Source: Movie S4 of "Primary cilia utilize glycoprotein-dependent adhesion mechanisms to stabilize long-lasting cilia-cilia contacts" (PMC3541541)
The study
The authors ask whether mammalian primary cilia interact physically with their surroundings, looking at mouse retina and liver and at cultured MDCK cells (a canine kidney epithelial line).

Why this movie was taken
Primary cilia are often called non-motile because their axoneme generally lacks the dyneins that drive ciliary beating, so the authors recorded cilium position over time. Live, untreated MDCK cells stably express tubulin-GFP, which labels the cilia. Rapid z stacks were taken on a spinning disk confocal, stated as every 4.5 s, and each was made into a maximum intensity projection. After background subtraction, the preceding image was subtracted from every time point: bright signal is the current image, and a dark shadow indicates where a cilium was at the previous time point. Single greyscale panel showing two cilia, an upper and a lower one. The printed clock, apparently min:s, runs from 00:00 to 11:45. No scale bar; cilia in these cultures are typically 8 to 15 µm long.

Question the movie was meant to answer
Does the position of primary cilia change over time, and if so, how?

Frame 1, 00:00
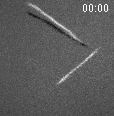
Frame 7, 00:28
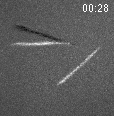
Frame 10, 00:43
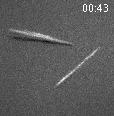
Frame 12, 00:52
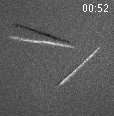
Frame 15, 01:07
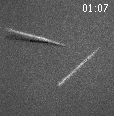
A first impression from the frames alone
The upper cilium seems to pivot at the near end of the lower cilium, so the two bases may be adjacent or joined. Frames: the upper shaft swings widely, yet when its straighter poses are extended past the visible near end (e.g. 02:09 with 02:19, 05:02 with 07:21, 10:43 with 11:45), most pairs of lines cross close to the lower cilium's near end. By eye the crossings lie within roughly a fifth of a cilium length of that end. Some early pairs, such as 00:28 with 00:43, cross nearer the visible shaft, so the pivot is approximate. The upper near stretch comes and goes on that side, and the lower cilium's near end also becomes faint in several later frames (e.g. 05:40, 09:40, 11:45), as expected if both dip out of the imaged depth there. Established: MDCK cells usually carry one cilium, and cells are roughly as wide as a cilium is long. Inference: a separation of about 1-3 µm would mean one cell with two cilia, two cells with bases beside a shared junction, or an upper cilium tethered near the lower one's base. In any of these cases the hidden base is farther away than the visible near end, which would explain the apparent slides along the axis. The notes treat the two cilia as independent neighbours and do not test this.

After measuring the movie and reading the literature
Swinging cilium does not hinge on its neighbour
In the one pair of cilia filmed, rebuilding the hidden original images shows that the swinging upper cilium points past the base of the lower one, always on the same side, in 143 of 144 traced frames, so nothing shows that the two bases are joined, although where the upper base really lies stays uncertain.

The upper base is not visible in this movie, and no depth, centriole or junction marker is available, so whether the two bases share a cell cannot be tested here. What can be tested is whether the upper cilium turns about the near end of the lower one, as the first reader proposed. In this one pair, it does not appear to.

The frames are the current projection minus about half of the preceding one, as the noise shows. Undoing this gives clean images of both cilia. The upper shaft bends and kinks. The lower is nearly rigid and swings about one point, within about a tenth of a pixel.

The strongest result is a consistent miss. Extended toward its base, the upper cilium passes the same side of the lower near end in 143 of 144 traced frames, by a median of 1.9 um, and comes within 3 px in only 5, all early. Simulated cilia hinged at that end miss equally on both sides and come within 3 px in 86-144 frames, even with bending and a shifting base. Crossings of near-in-time poses fall within a fifth of a cilium length in 42 to 64 of 219 pairs, not in most.

Some measurements favour the reader. Pivots fitted to separate periods lie 1.5-2.3 um from the lower near end in three of four, and two of the three cited pairs come near the stated limit in at least one fit. The crossing count is also a weak test, since strong bending brings it down to 31-39% for a true hinge there. A steady one-sided curve in the unseen stretch was not simulated and could rescue the idea.

The same simulations limit my own reading. A moving base at the visible near end and one hidden a few micrometres farther along both resemble the data. I therefore claim only that the upper base is probably separate from the lower one, not exactly where it is.

The upper near stretch does come and go. The lower near end dims steadily and without relation to it, so no shared cause is seen.

The source paper already marks two separate bases in Fig 2H and says that one base moves and that neighbours do not move together. Base rotation, kinking and actin-driven base motion are known or modelled in other settings; here they are suggestions, not tests. The other movies opened cannot test the point. The finding as stated is not borne out and should rank low.

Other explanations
1. Hinge at the lower base (joined, shared or tethered). About 5%. For: windowed pivots 1.5-2.3 um away in three of four periods; in frames 1-40, 5 of 40 basal lines (8 of 40 whole) come within 3 px; needs a steady one-sided curve in the hidden stretch. Against: line below it in 143 of 144 frames; near-end dimmings unrelated.
2. Separate base hidden beyond the visible end, 2-3 um from the visible lower near end. About 35% (part of the best account). For: simulated hidden base (92,57), 2-2.5 um away, with bending and jitter resembles the data. Against: no direct signal; frames up to 2 apart cross near the visible end (75% within 11 px), though bending pulls crossings that way. This distance does not tell one two-ciliated cell from two cells.
3. Upper cilium held on the lower shaft where its extended axis meets it. About 5%. For: axes meet a median 13.5 px (2.9 um) up the shaft. Against: window medians move from 8.7 to 15.7 px; the traced end stops at least 9 px short (the tracer is masked near the lower cilium); the averaged gap looks dark.
4. Display artefact of the subtraction. About 2%. Against: swings and fading remain after inversion.
Remaining about 3%: other.

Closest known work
Nearest: PMC3541541 (opened), the source paper, marks two separate bases in these same two cilia and reports that one base moves. Left over here: a pivot fit that finds no evidence against its separate bases, and visible bending in the upper cilium that its text plays down.
PMC3555858 (opened, abstract): primary cilia under flow show smooth bending, rigid-body rotation and hinged or kinked shapes. Same kinds of shape; differs in flow.
PMC7105448 (opened, passages): MDCK cilia modelled with basal body rotational stiffness and actin-driven basal body motion (citing Battle et al. 2015, which I did not open). Same cell line; differs in trapping the tip and in no pair of cilia.
PMC10952936 (opened, passages): several cilia in one cell after RACGAP1 loss. Precedent for two cilia in one cell; other lines, needs knockdown.
PMC7873843 (opened, passages): places the docked centrosome at the centre of the apical surface in polarized epithelial cells such as MDCK, which makes bases beside a junction less expected.

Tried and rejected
One fixed pivot (misses too large). Pivot drifting with the lower near end. Linked dimming of the near ends (none). Signal bridging the gap (none detected). Subtraction weights 0.3-0.8: only about 0.5 removes both shadow and noise correlation. My own stronger reading, that the base is at the visible near end, was dropped: simulations with a hidden base fit about as well. My use of the crossing fraction as decisive was also dropped, since strong bending lowers it to 31-39%. A check simulations are of line geometry only (one seed each); a check drew rods on movie noise. Limits: tracer masked close to the lower cilium; late lower-end drift partly reflects fading.

